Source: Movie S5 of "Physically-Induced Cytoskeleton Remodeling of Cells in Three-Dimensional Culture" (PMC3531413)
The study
The authors grow chicken embryo fibroblasts for three days in ring-shaped collagen tissue constructs, mount the rings on a motorised stretcher over a confocal microscope, apply a rapid stretch that is then held for 30 min, and follow the actin cytoskeleton of living cells.

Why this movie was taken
It shows one cell in a construct subjected to stretch; the stretch direction is vertical in the image. No drug treatment is mentioned. A small fraction of cells carry mCherry-LifeAct (red), which labels F-actin; in these cells it can mark stress fibers, filopodium-like protrusions and F-actin clumps. Single panel, 20X objective, images deconvoluted to highlight stress fibers. Stacks were generally taken every 5 min, the first about 2 min after stretch. There are 8 frames without a printed clock or scale bar. Not stated: the stretch level for this cell (constructs were stretched 10% then 30%, about 5% and 10% locally), whether the first frame precedes the stretch, and whether frames are single planes or projections.

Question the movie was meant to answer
What happens over time to stress fibers and cellular protrusions lying at different angles to the stretch direction when the tissue is stretched and held?

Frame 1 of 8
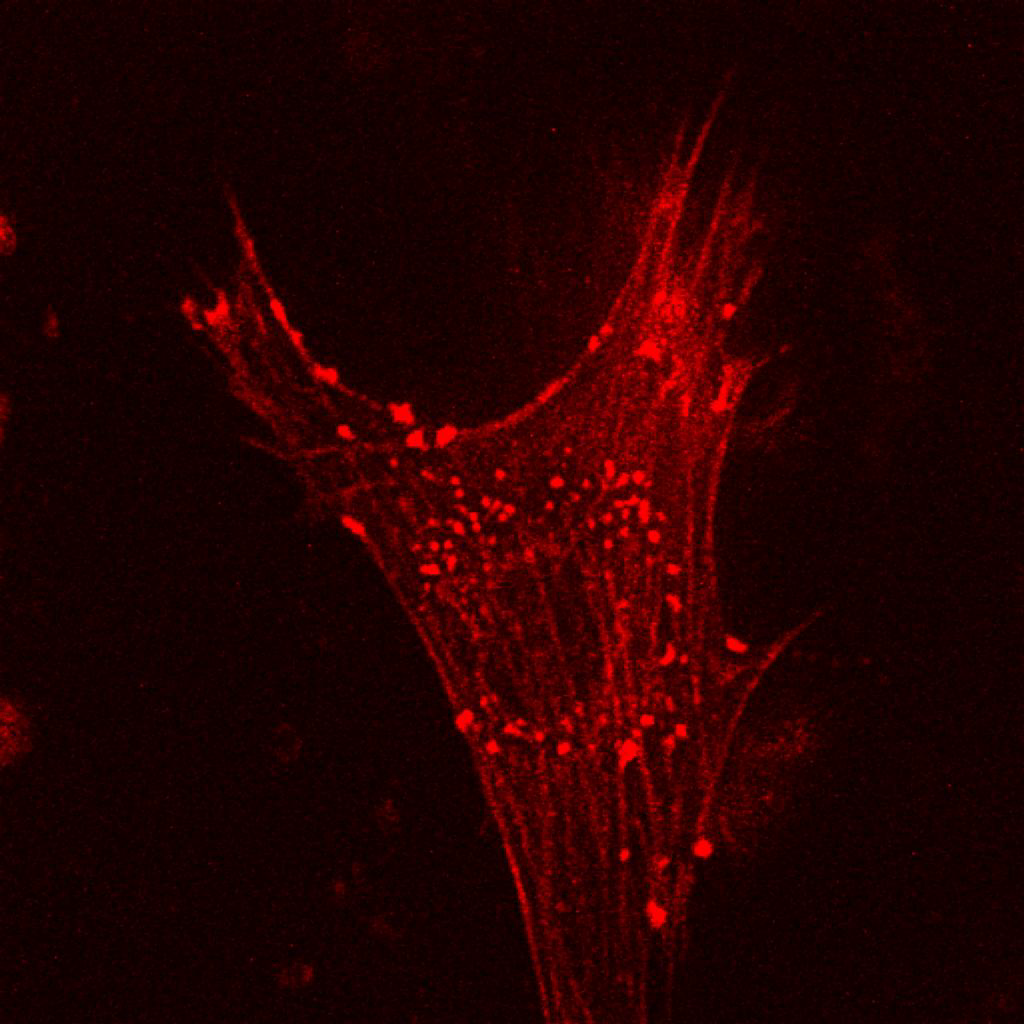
This fibroblast is anchored in a collagen matrix that it and its neighbours have been pulling on for three days. Its stress fibers, bundles of actin, crosslinkers and myosin II, normally carry that contractile load to integrin adhesions at the cell's ends. Tension in turn helps keep the bundles assembled, so a sudden, held stretch asks whether a fiber strained along its length survives, breaks or reinforces, and whether fibers and protrusions at other angles fare differently.

LifeAct shows a spread, polarised cell already aligned largely with the stretch axis: many fine, near-parallel stress fibers run through the trunk, which forks into two arms ending in thin, filopodium-like tips. The inward-curving, actin-lined edge between the arms suggests a cortex under tension, slung between adhesions. This arc lies nearly crosswise at its lowest point, and a few fibers cross the base of the smaller arm obliquely or transversely, while a pointed side protrusion slants outward, so one cell samples several angles.

Bright F-actin clumps dot the edges and surround a dimmer central region, probably the nucleus. They could be remnants of disrupted fibers, or aggregates or actin-coated vesicles present beforehand; since this frame may precede or follow the stretch, it cannot decide.

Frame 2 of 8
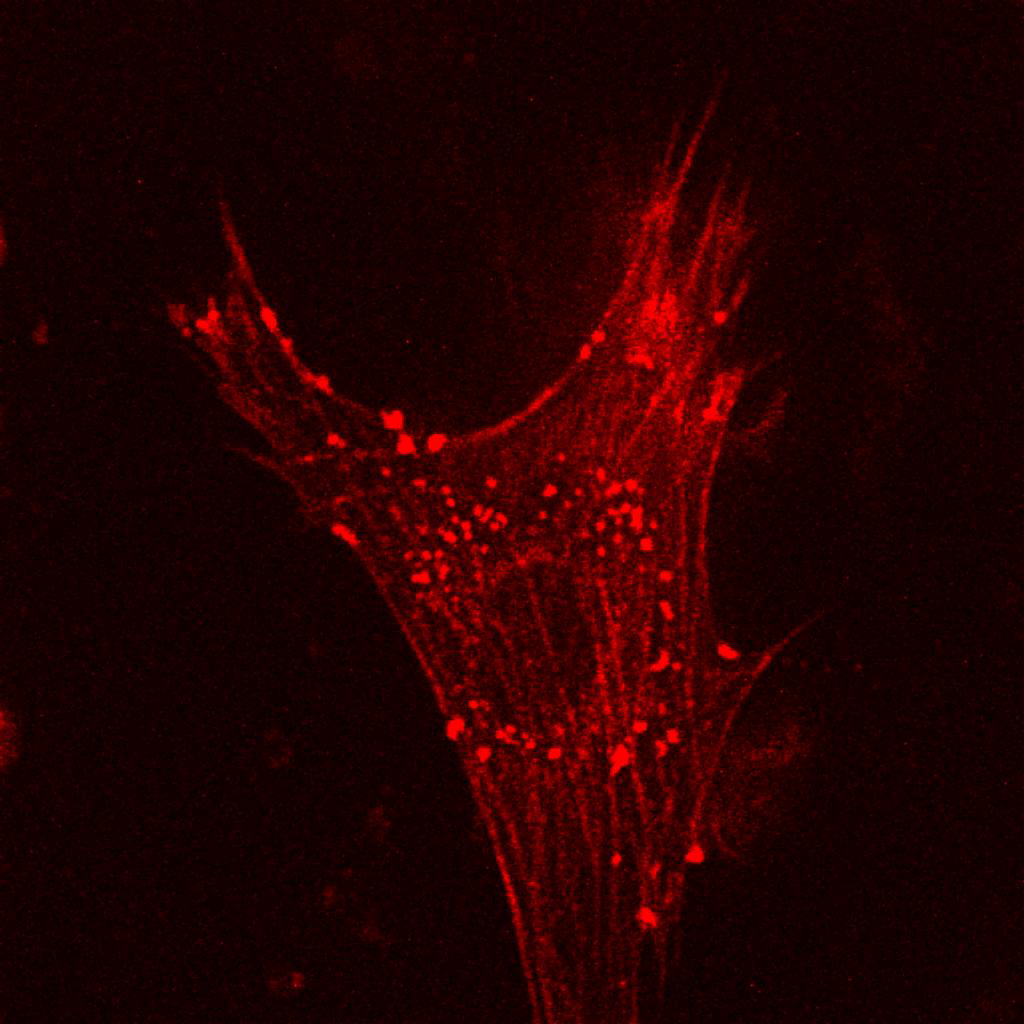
The fibroblast holds its contractile architecture steady over this interval, probably about 5 min. The axial stress fibers still run through the trunk, and the oblique and crosswise fibers at the base of the smaller arm persist. Adhesions presumably still balance myosin tension, as the two arms and the tense arc between them keep their shape.

Clump-to-clump distances along the stretch axis stay within about 1% of before, if anything slightly shorter. A 5–10% local stretch between these frames should have lengthened them visibly, so both frames probably fall on the same side of the stretch, most likely in the hold. The small shift of the whole cell is shared by blurred neighbours, so the tissue moved, not the cell.

Nearly every F-actin clump keeps its place among its neighbours, which fits slow or anchored aggregates better than freely trafficking vesicles. The fine arm tips and slanting side protrusion remain extended, with no clear retraction at any angle.

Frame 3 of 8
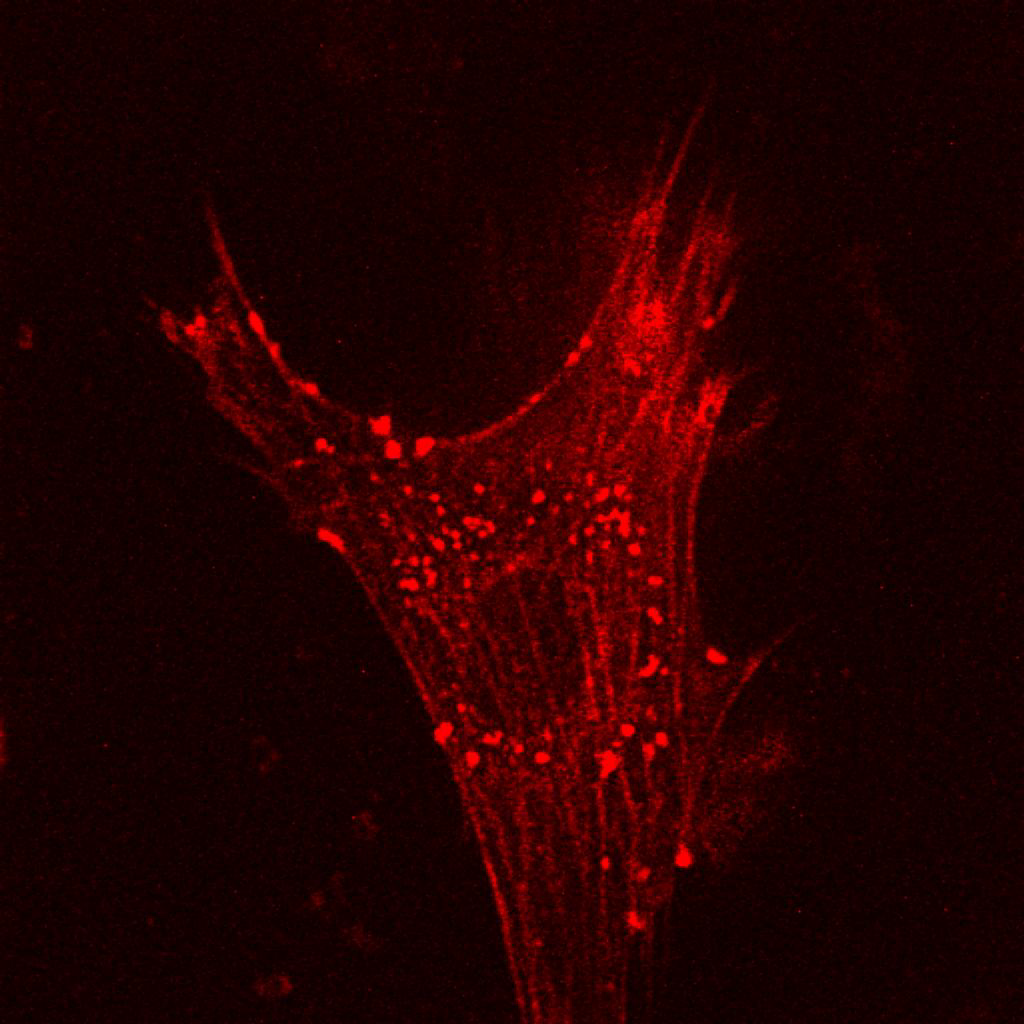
The fibroblast keeps its anchorage and axial bundles, but the region around its nucleus may already be drawing together very slightly. F-actin clumps above and below the nucleus are about 1% closer along the stretch axis, as in the previous interval, while their crosswise spacing does not change. That is the opposite of a new stretch, and small enough that it could be gentle myosin-driven shortening or slight tilt. The whole cell and its blurred neighbours shifted together again, so most of the movement belongs to the tissue. The axial stress fibers remain continuous beside and across the presumed nucleus, with no break or recoil. Each bundle probably keeps exchanging actin and crosslinkers while its overall structure persists.

The weakest signals are off-axis: the slanting side protrusion and the fine, nearly crosswise process below the smaller arm look fainter, though both still reach nearly as far relative to the cell body. At the tip of the same arm, a fine spike now stands out from the outer prong. Early loss of F-actin from processes carrying less tension is possible, but a slight focus change could also dim thin structures. The clumps keep their arrangement, even in the crowded group above the nucleus, which further supports anchored or slow aggregates.

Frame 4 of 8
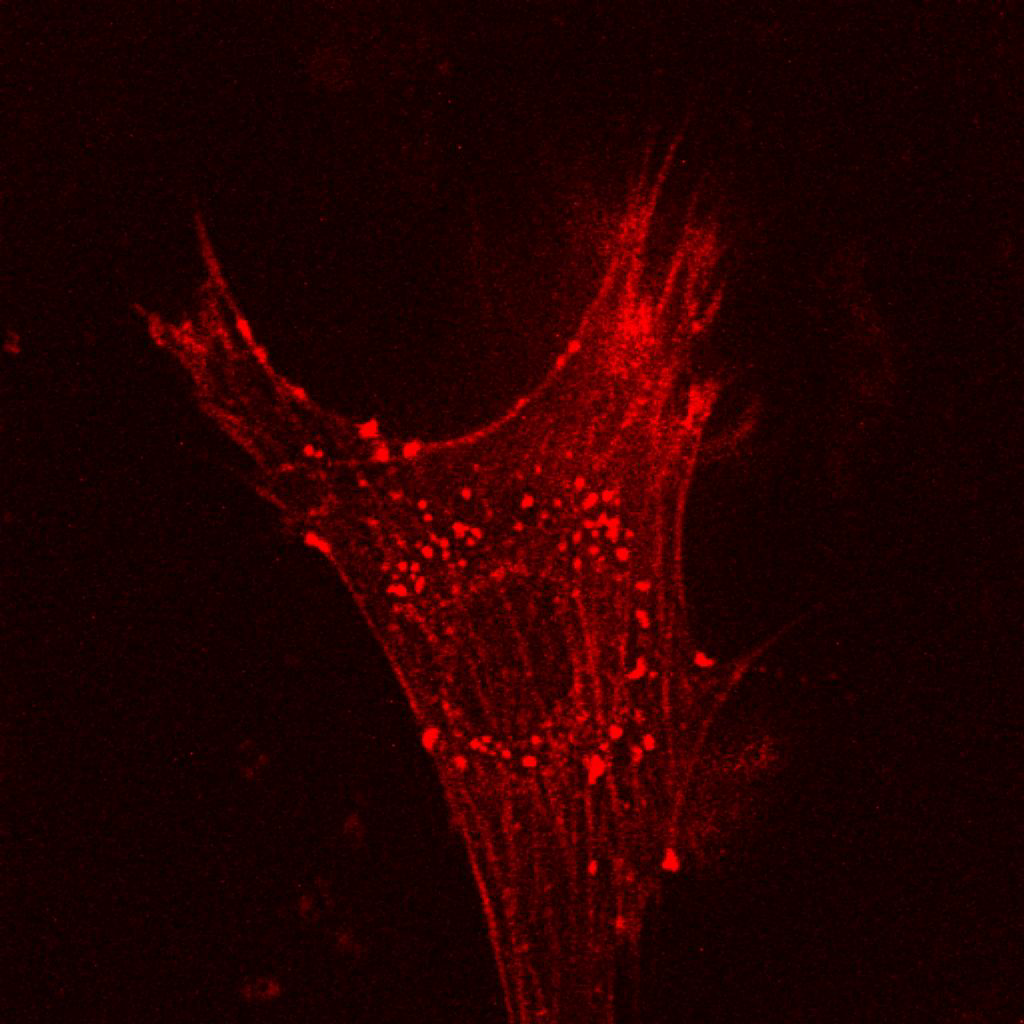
The fibroblast keeps its overall length and force balance while its central region goes on tightening slightly. Spacing from the arc to the lower trunk is unchanged within about 1%, but clumps above and below the nucleus are another 1% or so closer along the stretch axis, so the shortening is local. The tense arc keeps its curve, so its end adhesions probably still hold.

Off-axis actin does not behave uniformly. The nearly crosswise process below the smaller arm has become shorter, and its base sits lower along the cell edge. What remains is a sharp, bright line, and the arm beside it stays crisp with its new tip spike still extended, so this looks more like real retraction or reorganisation than defocus. In contrast, the crosswise fiber spanning the base of the same arm is clearer, and the slanting side protrusion can be traced slightly farther out, which weakens my earlier suggestion that it was losing F-actin.

The finest process of the larger, near-axial arm can be followed less far, and the axial fibers over the presumed nucleus look less distinct as its dark outline sharpens. A slightly deeper focus explains those changes. No axial bundle shows a gap or recoil.

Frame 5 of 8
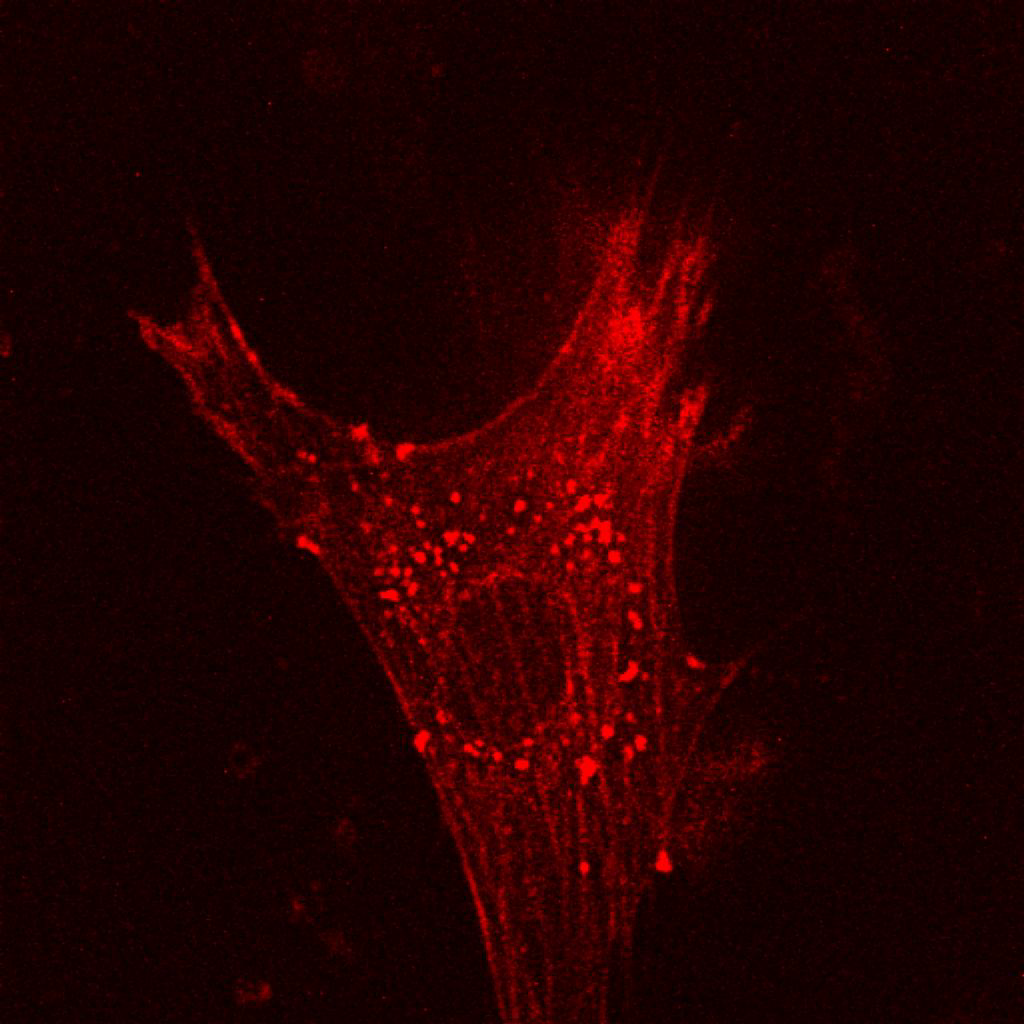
The fibroblast keeps its axial bundles and overall length under the held load, while its centre continues to shorten by about 1% per interval. Clumps above and below the nucleus are now nearly 5% closer than at the start. Most of this comes from the upper clumps moving toward the nucleus and away from the arc, which stays with the surrounding tissue. Uniform shrinkage or simple tilt of the whole cell would not separate them in this way, so internal contraction between anchored ends is plausible.

What fades is thin, peripheral actin at several angles. The nearly crosswise process below the smaller arm is reduced to a stub, although the adjoining arm edge remains sharp, so retraction is likely there. The longest process of the larger, near-axial arm is barely traceable, the outer part of the slanting side protrusion is faint, and the crosswise fiber at the smaller arm's base has dimmed again. That reversal makes its earlier brightening look like a focus effect, not reinforcement. F-actin beads along both flanks of the arc have also weakened, while most clumps deeper in the cell persist in place. The beads may be disassembling, but a shift of focal plane or bleaching would also dim these thin structures. Retraction of the larger arm's tip remains possible.

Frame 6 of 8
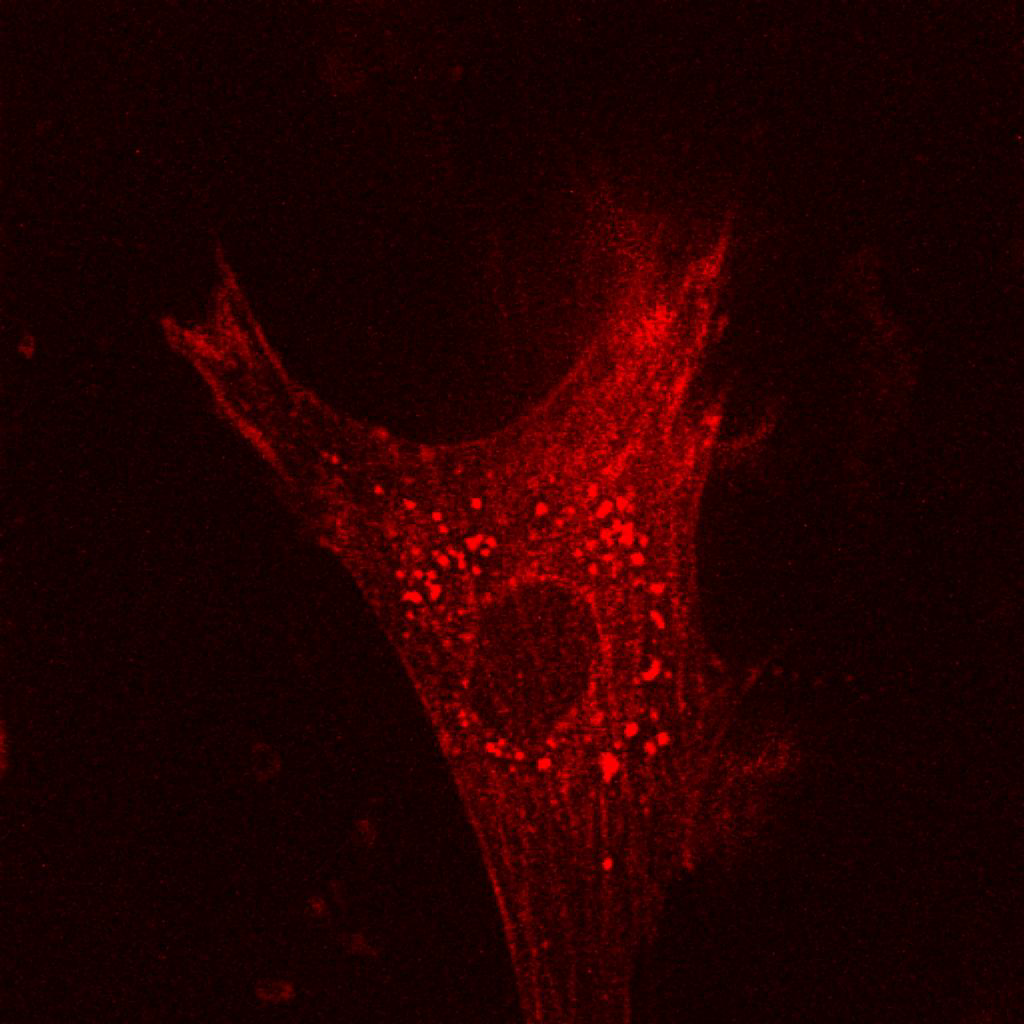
The fibroblast's deeper cytoplasm now dominates the view, so this frame says little about fiber loss. The presumed nucleus has become a sharply bounded dark oval, and the fine axial fibers that crossed it have almost disappeared. Clumps on both flanks and at the base of the side protrusion faded in the same step, along with the protrusion's outline. Losing surface fibers and edge clumps together, while clumps around the nucleus stay bright and ordered, fits an optical section passing deeper through the cell better than widespread disassembly. It also weakens my suggestion that the arc's beads were disassembling.

Axial bundles below the nucleus continue without recoil, though they stand out less. Clumps above and below the nucleus move about 3% closer along the stretch axis, faster than the roughly 1% of each earlier interval, while their crosswise spacing and the neighbours' spacing barely change. A deeper section alone would not carry individual clumps toward each other, so slow myosin-driven shortening is a reasonable guess, with out-of-plane tilt the main alternative. The larger arm's fading tips cannot establish retraction.

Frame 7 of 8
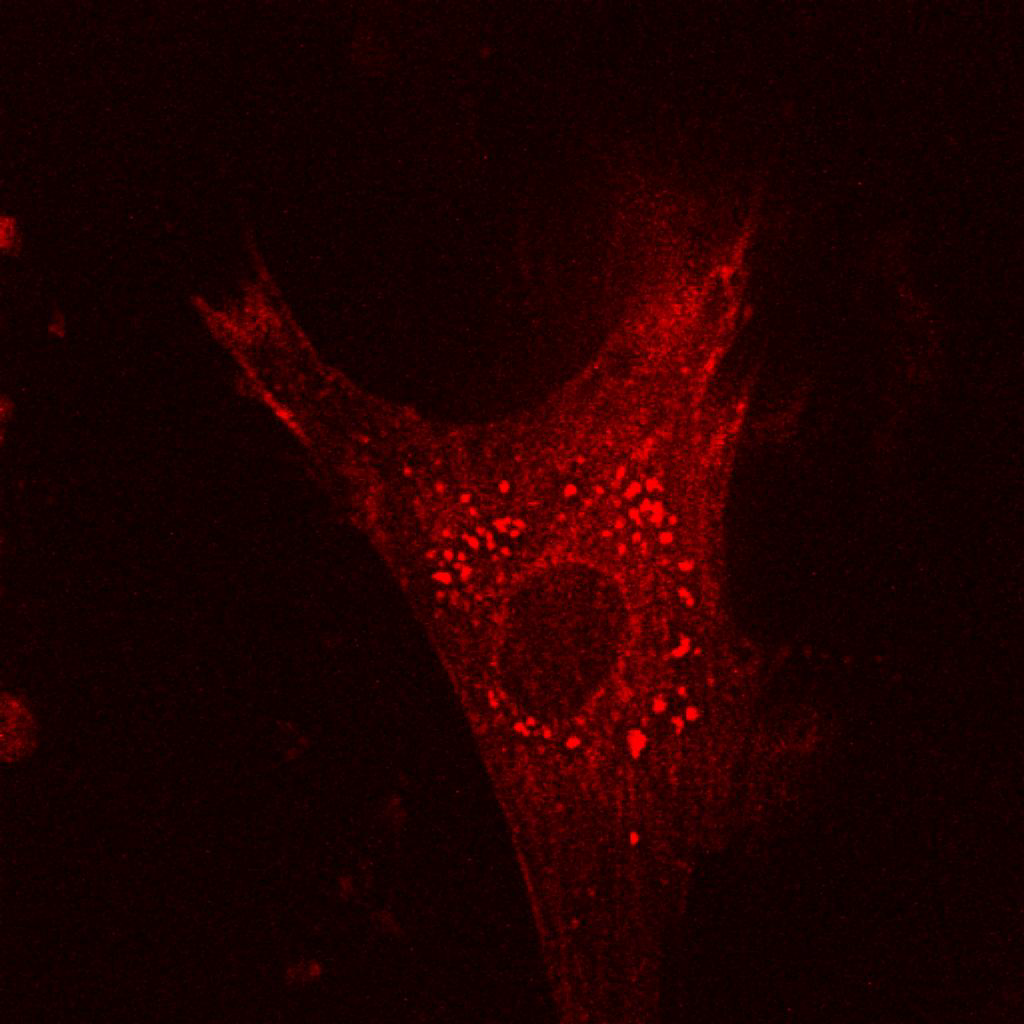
The fibroblast keeps its anchorage while its interior goes on shortening along the stretch axis. Clumps above and below the nucleus are about 2% closer together, as are those above the nucleus and the one persisting in the lower trunk. Their crosswise spacing and the distances between neighbours hardly change, so the tissue drifted without shrinking as a whole. Myosin could be drawing the centre together, or weakening axial bundles could be letting it recoil. Tilt out of the plane could contribute, but the smaller arm has not been pulled in toward the nucleus, so neither a uniform tilt nor a whole-cell contraction fits well.

The presumed nucleus looks slightly shorter, which fits either axial compaction or a section nearer its middle. Axial bundles below it have become fainter and less distinct, and the side protrusion is almost lost. Part of the fading is an overall drop in image brightness, since the cell-free matrix dims too. Because clumps around the nucleus stay bright and ordered, depth still explains the rest better than general actin disassembly. No bundle visibly snaps or recoils, so partial bundle loss remains unproven.

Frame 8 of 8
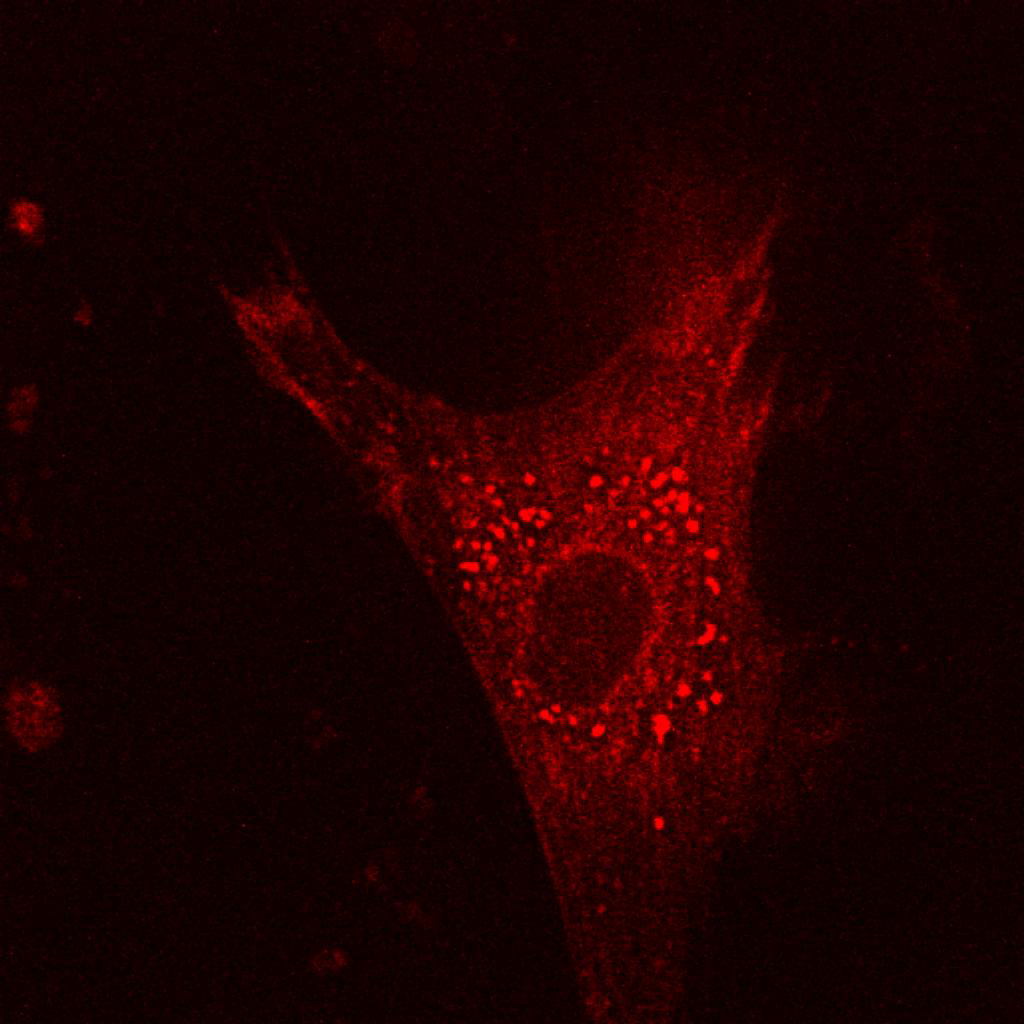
The fibroblast keeps drawing together along the stretch axis, mostly around the presumed nucleus. F-actin clumps above and below it are about 2% closer than before, while crosswise spacing and neighbour spacing stay nearly constant. The clump farther down the trunk keeps its distance from those just below the nucleus, so the lower trunk follows without shortening itself. The nucleus also looks slightly shorter. This fits slow myosin-driven compaction of the centre in a still-anchored cell, although relaxation of weakened axial bundles or a local tilt could do the same.

The smaller arm keeps its prongs, with the inner one thin and faint, and the arc keeps its curve, so anchorage there appears intact. The larger arm's tip fades again, though out-of-focus haze beside it prevents me from calling retraction. The side protrusion itself can no longer be traced. Only the row of faint dots that has lain beside it since the beginning still points outward, nearly crosswise.

Overall, this cell shows no fiber snapping. The nearly crosswise process below the smaller arm is the best case for real off-axis loss, because it shortened while the arm beside it was sharp. Thinning of the axial bundles remains possible but unresolved.

